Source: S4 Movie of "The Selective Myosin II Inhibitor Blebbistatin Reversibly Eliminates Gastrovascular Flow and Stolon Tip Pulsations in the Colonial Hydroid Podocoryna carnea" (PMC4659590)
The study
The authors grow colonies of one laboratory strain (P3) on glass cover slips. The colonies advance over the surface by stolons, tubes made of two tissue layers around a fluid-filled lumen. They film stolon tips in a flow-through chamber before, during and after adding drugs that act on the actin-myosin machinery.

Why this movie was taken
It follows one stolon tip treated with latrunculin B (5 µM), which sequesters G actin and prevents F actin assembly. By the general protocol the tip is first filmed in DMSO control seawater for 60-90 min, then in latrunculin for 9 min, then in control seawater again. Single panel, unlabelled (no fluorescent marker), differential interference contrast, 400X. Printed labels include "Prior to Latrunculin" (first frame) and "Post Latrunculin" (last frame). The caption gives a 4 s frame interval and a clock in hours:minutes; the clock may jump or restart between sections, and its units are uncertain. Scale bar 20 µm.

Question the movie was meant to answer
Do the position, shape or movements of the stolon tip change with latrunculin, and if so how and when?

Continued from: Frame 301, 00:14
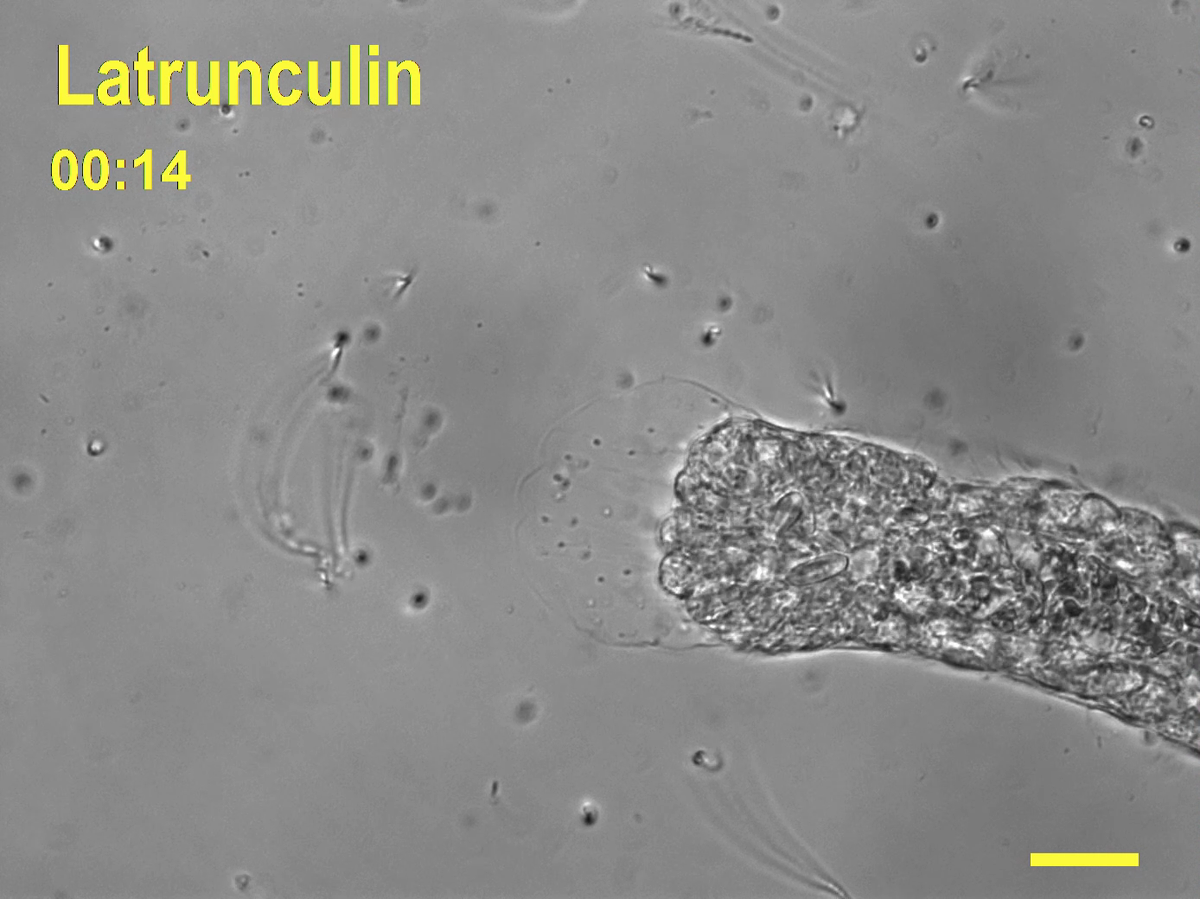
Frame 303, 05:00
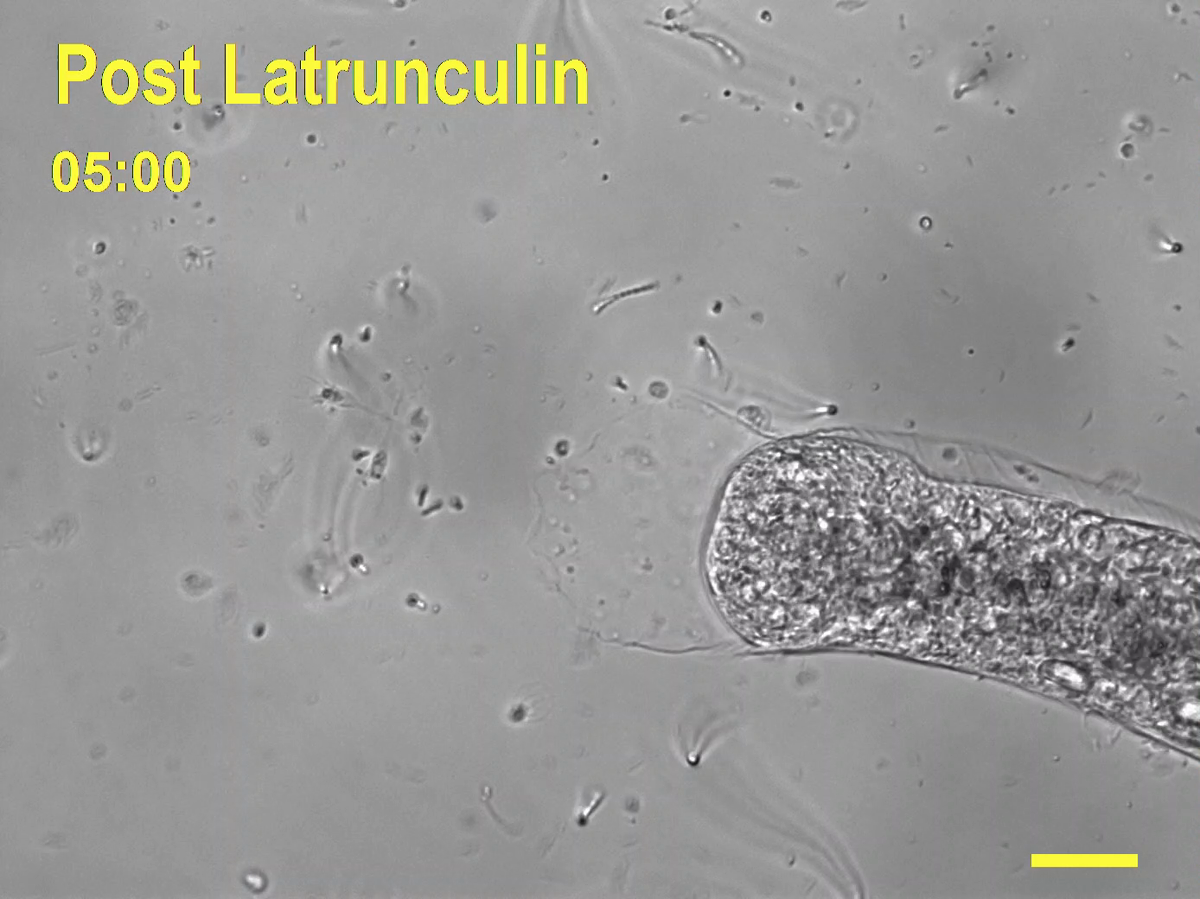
By the post-latrunculin stage, the tip has rebuilt a smooth, closed surface without regaining lost ground. The separate lobes of its face have merged into an even dome about 40 µm across, consistent with cells restoring cortical actin and tight packing once the drug is washed out. The apex lies about 9-10 µm further back, roughly 36 µm behind its old outline. Resealing and advance are therefore separable; whether the extra withdrawal came before or after smoothing is unknown.

A thin, clear rim about 2 µm thick now covers the front, possibly newly secreted perisarc. The old casing persists but looks crumpled, and strands again cross a gap of about 5 µm along one side of the shaft. Granule-laden, probably endodermal, cells are diffuse, with no clear lumen, though focus may contribute. The clock's last digits advance once per minute at the stated frame interval, so the reading means hours and minutes and nearly five hours were not filmed. One instant cannot show whether pulsing has resumed. The intact tip flashing up just before this section repeats the first latrunculin view, so it is an editing repeat, not recovery.

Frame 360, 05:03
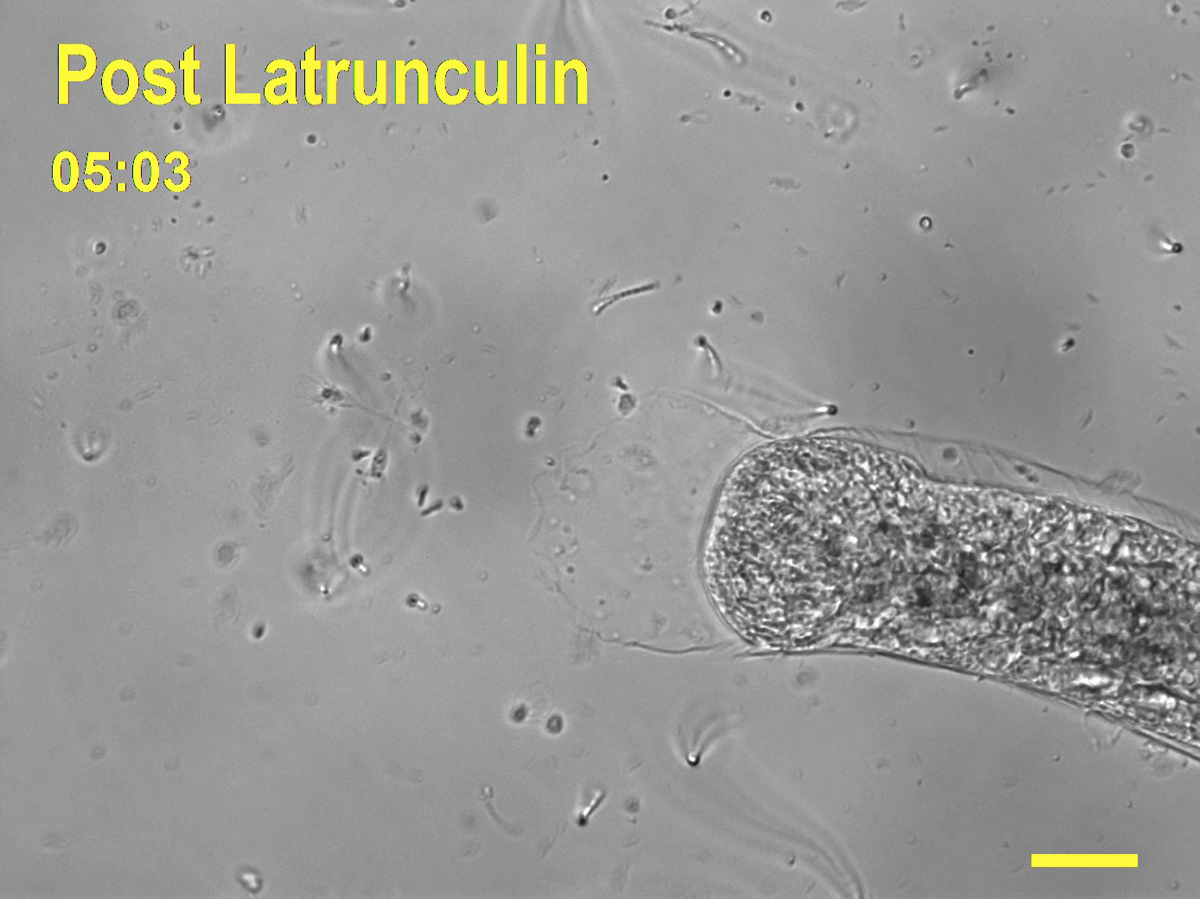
The tip has regained reversible movements by the post-latrunculin stage, but makes little net progress. Its granule-laden, probably endodermal, core withdraws from the dome: first it stands out as a distinct column behind a pale border, while the older shaft briefly becomes paler, then it slides back and its leading end shifts by well over 10 µm. The apical face flattens and draws back a few µm behind its clear rim, holds, and rounds out again to within about 1 µm of its starting position.

As the face rounds out, a pale, grainy lumen opens in the older shaft for about 40 s (nominal interval) and then closes, while the core returns toward the dome. This resembles a weak control pulsation and suggests that actin-based shape change has partly recovered. Fluid return could aid the re-extension; one excursion cannot establish a rhythm, and focus exaggerates some of the core's changes.

In the shaft wall, a capsule, probably a nematocyst, rides back about 13 µm with the core while the apex moves far less, so the wall shears or shortens locally. Two overlapping capsules are then visible; one stays back and the other moves about 5 µm toward the tip again, so which is the original is uncertain. The clear front rim stays put as the tissue withdraws, supporting a perisarc-like layer.

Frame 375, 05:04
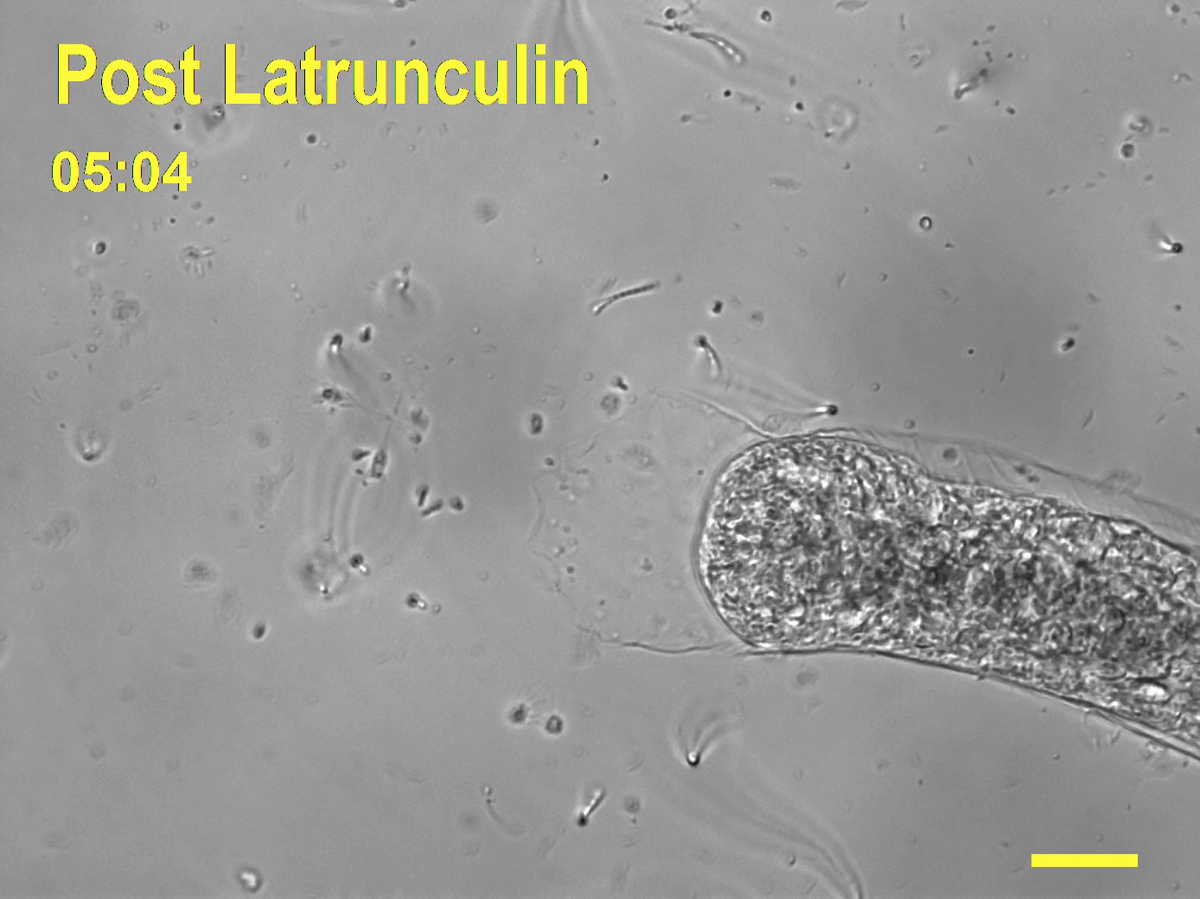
The tip stays nearly put while tissue behind it moves forward, the slow end of a weak re-extension. Over about a minute (nominal interval), the apex holds within about 1 µm, but the deeper part of the granule-laden, probably endodermal, core moves forward about 3-4 µm and its leading end spreads further into the dome. The shaft-wall capsule, probably a nematocyst, moves toward the tip by only 1-1.5 µm, so the inner tissue shifts more than the wall. The radial streaks give way to rounder cell outlines, as in control extensions, though focus contributes.

Recovering actomyosin in the shaft may push tissue forward, or tension that had drawn the core back may be relaxing, while the dome deforms internally; the clear rim, if it is perisarc, may help hold the front in place. One side of the older shaft bulges, then steps inward, suggesting uneven wall contraction. The shaft lumen is closed in this interval, so, as in controls, tissue can keep creeping forward without visible filling.

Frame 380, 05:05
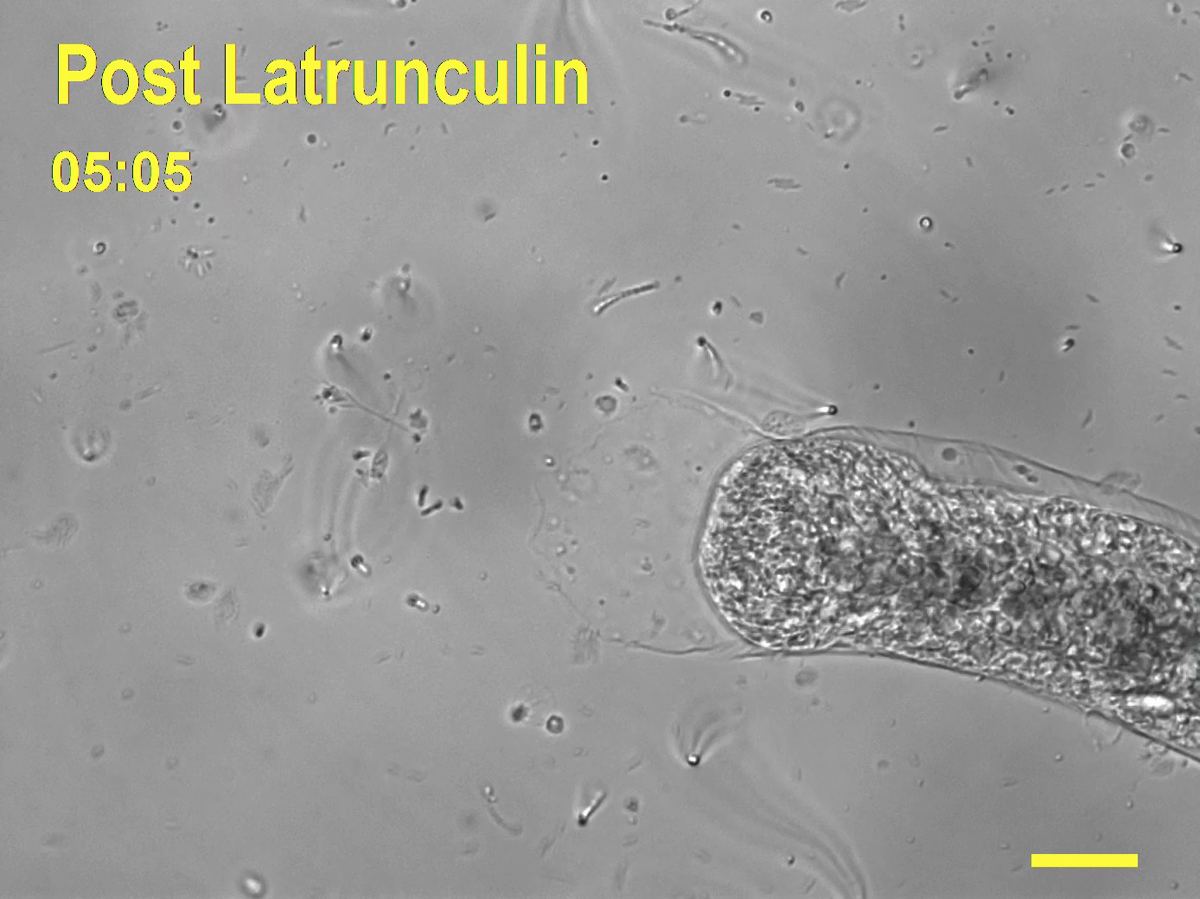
The recovering tip holds its ground over this short interval, about 20 s at the nominal frame interval, while its internal tissue may be starting to draw back. The apex stays within about 0.5 µm and the dome remains about 40 µm wide, but one flank of the dome settles inward by roughly 1 µm from the thin outer layer. The granule-laden, probably endodermal, core looks less extended into the dome, and fine radial streaks and a rough edge replace the rounder cell outlines, as in control retractions.

Renewed actomyosin tension in the dome could bunch its cells without moving the front, but focus was lost and regained in between, so most of the internal change could be optical. The shaft-wall capsule, probably a nematocyst, barely moves along the shaft, which argues against a whole-tip pull. Its forward drift has thus paused, and the possible re-extension I suggested earlier has produced no advance. No clear lumen opens.

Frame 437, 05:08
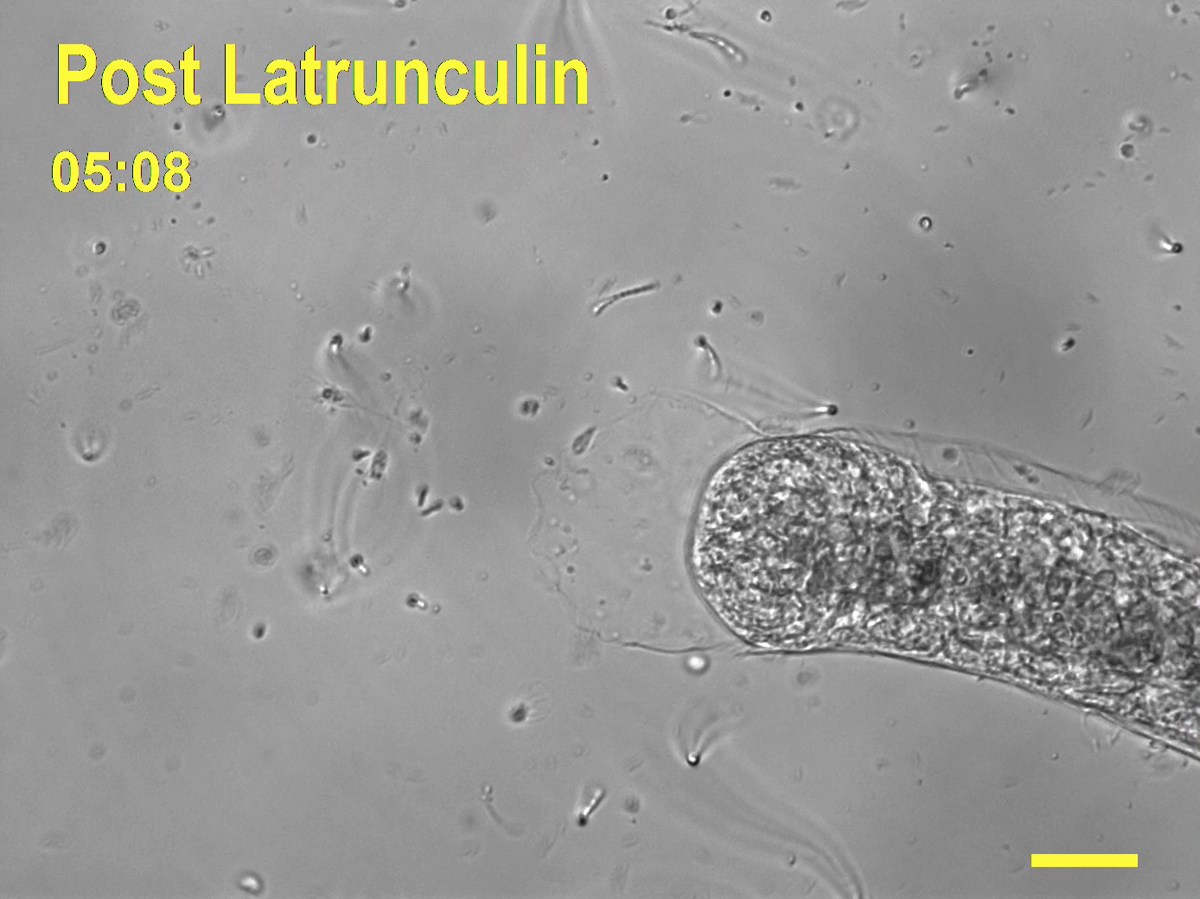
The recovering tip completes a clear retraction-extension cycle and ends with a small gain, good evidence that pulsation has resumed. The apex draws back about 2 µm over some 45-50 s (nominal interval), recovers that ground within about half a minute, stays near its starting position for more than a minute, then creeps forward another 1-2 µm. The granule-laden, probably endodermal, core moves more: its leading end withdraws from the dome by 12 µm or more and the deeper core by about 5 µm, then both return and finish further forward. The dome cells stay radially streaked during withdrawal, and become rounder behind a smoother edge as the tip extends, as in controls.

As the apex recovers, a pale lumen containing dark particles or cells opens in the older shaft, stays open for about 45 s and closes before the final creep. Filling thus accompanies the fast part of re-extension, while the slow part proceeds with the lumen shut, much as before the drug. This opening follows the previous one by nearly 4 min, the control interval, so the rhythm has recovered better than the amplitude, which is still below the 8 µm control swing.

The shaft-wall capsule, probably a nematocyst, slides back a few µm and then forward before becoming hard to identify, so the wall itself probably shortens and relengthens. Renewed actin turnover after washout probably restores these deformations. The apex is still about 34 µm behind its old casing.

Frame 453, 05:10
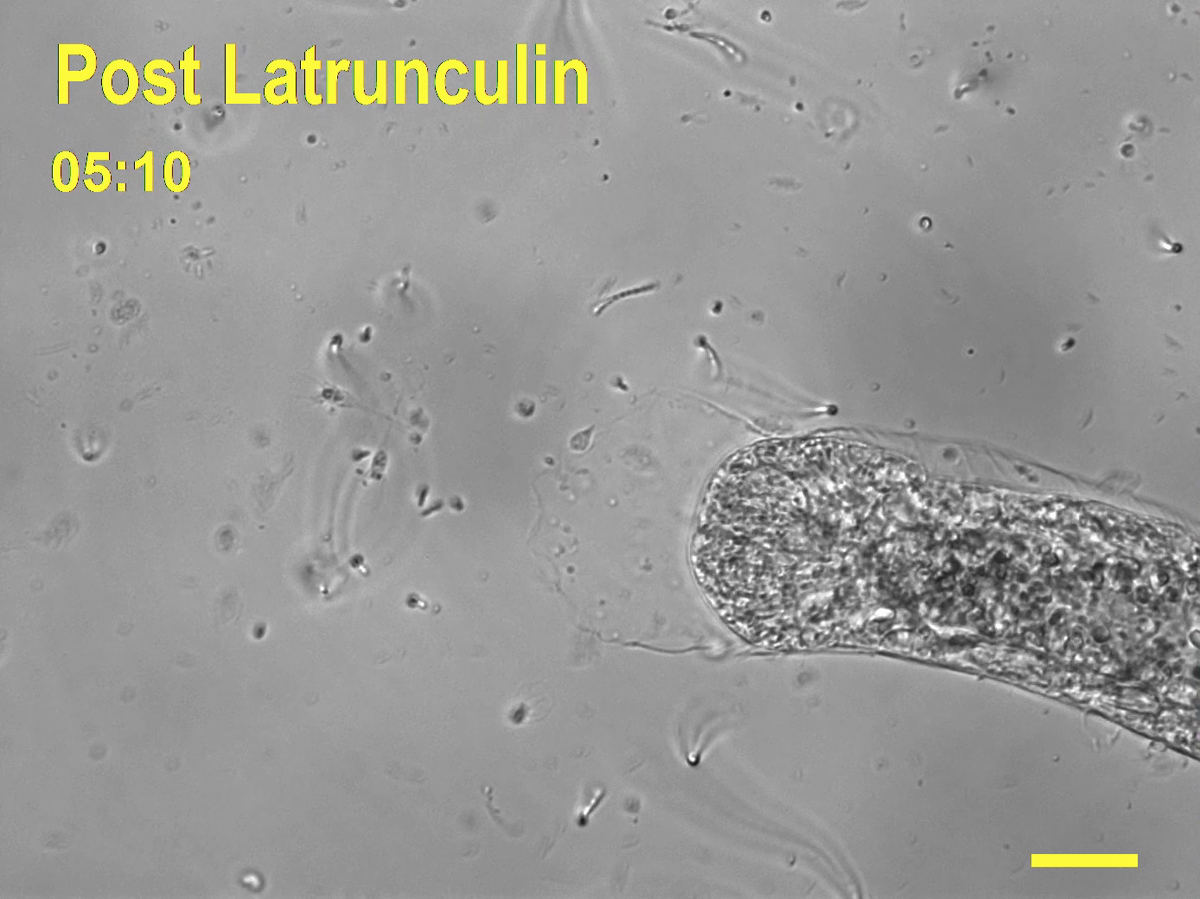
The recovering tip goes through another weak withdrawal and starts to recover from it, with the inner tissue again moving much more than the apex. The apical face draws back about 2 µm over some 35 s (nominal interval), then regains more than half of this by the end. The granule-laden, probably endodermal, core withdraws from the dome, its leading end by 12 µm or more. The dome's edge roughens and its cells become radially streaked, as in control retractions. This excursion comes nearly 4 min after the last one, close to the control interval, so it strengthens the case for resumed pulsation, probably supported by renewed actin turnover.

In the last 20 s, as the apex recovers, the core in the shaft loosens into well-separated, rounded cells and a pale lumen begins to open between them, while the shaft wall seems to press closer to the probable perisarc. Returning gastrovascular fluid would spread the endoderm this way, although sharper focus contributes. Filling again follows the withdrawal and accompanies the start of re-extension, so fluid may help push the tip forward without having caused it to draw back. The shaft-wall capsule, probably a nematocyst, reappears and slips back 2-3 µm before fading, consistent with local wall shortening.

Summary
A Podocoryna stolon tip is a closed, two-layered epithelial tube whose growing end pulses forward and back, probably through actomyosin shape change in its walls together with lumen fluid. Before latrunculin (clock 00:10 counting down to 00:00), the apex swung by 5-8 µm about every 4 min, with a dome about 50 µm wide. The cycle had a repeating order: the shaft lumen opened, the tip recoiled about 40 s later, re-extended quickly while the lumen was open, and the lumen then closed. In two of these closed phases the apex still crept forward by 1-3 µm.

In latrunculin, the shaft first drew away from its probable perisarc (00:05). The inner core and shaft tissue then slid back ahead of the apex, by about 30 µm, and by 00:08 the apex had withdrawn about 22 µm, leaving an outline of its old surface. It became blunt and radially streaked, stopped withdrawing by about 00:11, and its face then rounded into lobes, without re-extending.

In the post-latrunculin section (05:00-05:10), the tip again had a smooth dome, about 40 µm wide, but sat about 34-36 µm behind its old apex. Excursions of about 2 µm resumed, with larger shifts of the granule-laden, probably endodermal, core and brief lumen openings in the older shaft nearly 4 min apart. The tissue stayed cohesive throughout.

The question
Yes: position, shape and movement all changed. The apex was still near its control position at 00:05 in latrunculin, then withdrew at a rate rising from about 3 to 8 µm per minute, to about 22 µm back at 00:08, against control swings of up to 8 µm. The dome became blunt and narrower, and pulsation was replaced by one-way withdrawal for the roughly 10 min filmed. About five hours later the tip had a rounded dome and a pulsation rhythm close to the control, but weaker apex movement and no recovered ground.

The movie answers clearly for this tip's collapse, and partly for cause and timing. It follows one tip, the first minutes in drug and nearly five hours of recovery were not filmed, and the exact moments of drug entry and washout are not visible. Actin filaments and fluid pressure were not measured.

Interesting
1. The collapsing tip left a persistent outline with strands crossing the gap. The apex may already be coated and anchored by thin matrix or young perisarc. I am fairly confident of a physical layer, less so of its composition. Chitin staining, electron microscopy and live adhesion markers would test this.

2. The core and shaft retracted first and further than the apex, while new actin assembly should have been blocked. This points to a pull from behind the tip rather than an apex that simply lets go. Axial muscle fibres of the gastrodermis, which reach the tip in this species (PMC3743812), are one candidate; elastic tension or lost lumen pressure are others. I am confident of the order of movement, but not of the force. Combining latrunculin with a myosin inhibitor, laser-cutting the shaft, or controlling lumen pressure would separate them.

3. After treatment, the leading end of the core moved 12 µm or more while the apex moved only about 2 µm, whereas in the control core and apex moved by similar amounts. Endoderm and ectoderm may slide or deform separately, or the new front rim may restrain the apex. Confidence is moderate, because focus changes affect the core. Layer-specific labels with three-dimensional imaging would show whether the layers slip, and longer filming whether growth resumes.

